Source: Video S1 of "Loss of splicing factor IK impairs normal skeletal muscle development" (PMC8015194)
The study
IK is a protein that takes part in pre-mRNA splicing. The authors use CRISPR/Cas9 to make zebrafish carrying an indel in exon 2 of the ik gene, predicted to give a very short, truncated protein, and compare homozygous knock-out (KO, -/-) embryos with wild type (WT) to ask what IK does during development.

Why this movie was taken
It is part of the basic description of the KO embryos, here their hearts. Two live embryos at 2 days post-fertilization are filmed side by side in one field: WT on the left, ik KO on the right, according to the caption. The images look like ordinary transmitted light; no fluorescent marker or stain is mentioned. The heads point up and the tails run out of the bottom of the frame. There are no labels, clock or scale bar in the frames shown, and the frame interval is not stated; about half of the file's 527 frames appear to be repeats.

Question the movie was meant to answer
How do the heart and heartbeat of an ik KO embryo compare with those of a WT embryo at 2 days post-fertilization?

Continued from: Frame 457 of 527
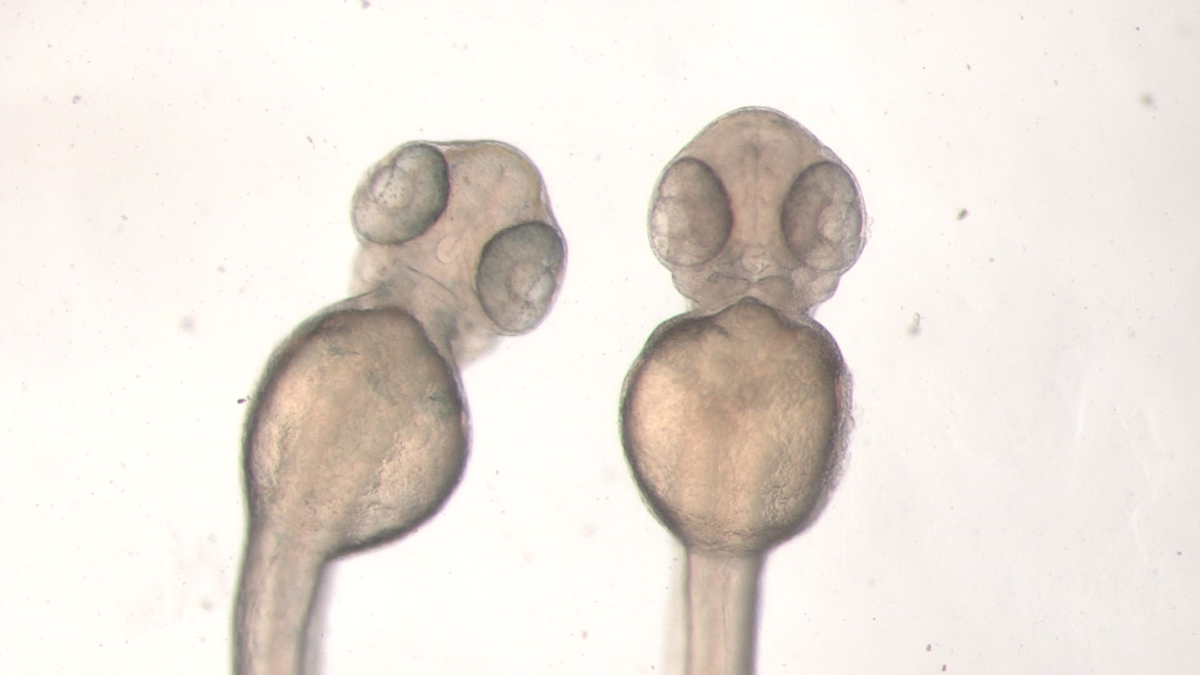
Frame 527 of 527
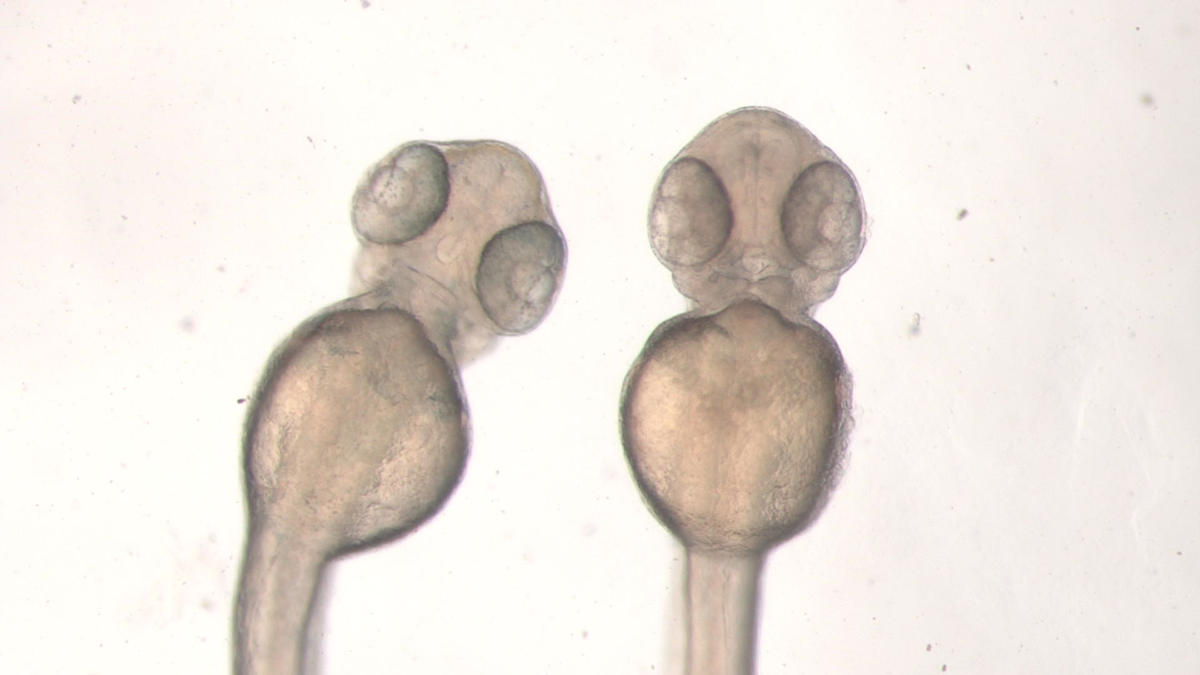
Both hearts are still beating at the end of the movie, and the KO heart is still slower. The KO's round lobe is full and reddish, draws up into a paler peak, reddens, pales and begins to redden again, two cycles in about 22 frames, while the WT heart fits in between two and three. Over the whole film WT beats about 64 times and the KO about 49, a KO rate of roughly 77% of WT. If the file plays in real time at 25 to 30 frames per second, which is a guess, that means about 3.1 to 3.7 beats per second in WT and 2.3 to 2.8 in the KO.

The KO's flank patch still flickers, blood still streams toward the inflow and no swelling has appeared. The movie thus shows a regular, working but slowed KO heart. It does not show whether the output per beat is normal, and it is one embryo of each genotype.

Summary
At two days, pacemaker cells at the inflow of a zebrafish heart normally trigger each beat, and coupled cardiomyocytes contract the atrium, then the ventricle. Blood returns to the heart across the yolk. In this movie both hearts beat from start to finish. In each, a lobe on the front flank of the yolk reddens first and a rounder lobe under the head reddens next, then pales, most likely an atrium loading a ventricle that then empties. In WT a faint reddish streak toward the head follows the emptying, as blood leaving by the outflow would give. WT beats about every 8.2 frames (64 beats in all) and the KO about every 10.7 (49 beats), both regularly and without pauses. The kymograph crosses only the KO heart and shows its even bands. Blood streams over both yolks toward the inflow, so the KO heart drives a circulation. The KO shows no gross pericardial swelling.

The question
The movie answers the question for rate and rhythm. The ik KO heart beats regularly, with two lobes filling in order, but at roughly 77% of the WT rate. Both embryos are in one field, so the unknown frame interval cancels out of this ratio and the temperature is presumably shared. The authors' movie at 3 days points the same way in another view: 26 KO beats to 31 WT beats in the same span, about 84%. Losing normal zygotic IK has therefore slowed the heart without stopping it, making it grossly irregular or causing obvious cardiac oedema by two days. Chamber size, contraction strength and output are not measured, because the embryos lie at different angles, and one embryo per genotype cannot show a general difference.

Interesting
The KO heart is slow but orderly. The slowing itself is fairly certain in this pair; its cause is a guess. Heart rate normally rises as the embryo ages (PMC7005164), so a general delay could explain it. Mis-spliced pacemaker or calcium-handling transcripts could too, as could limited energy supply, which slows the zebrafish pacemaker in a mitochondrial enzyme mutant (PMC4335124). Staging the siblings, pacing the heart electrically and sequencing cardiac transcripts would separate these. Maternal IK may explain why the heart works at all. Transcripts of another spliceosome gene, sart1, are supplied maternally, and its mutants look normal until about two days (PMC7690441).

Blood on the KO yolk seems to move more slowly than on the WT yolk, about one pixel per frame against one and a half to two. A slower heart, a weaker one or wider veins would each do this, and the views differ, so confidence is low. High-speed imaging of labelled red cells in matched views would test it. The reddish KO flank patch flickers like passing red cells, while the granular margin below it is static and may be roughened skin.

The KO eyes look paler and narrower, which could mean delayed growth, reduced pigmentation or death of retinal progenitors. Confidence is low because the embryos are oriented differently. Eye measurements, cell-death and proliferation staining in genotyped siblings, and rescue with ik mRNA would test it.

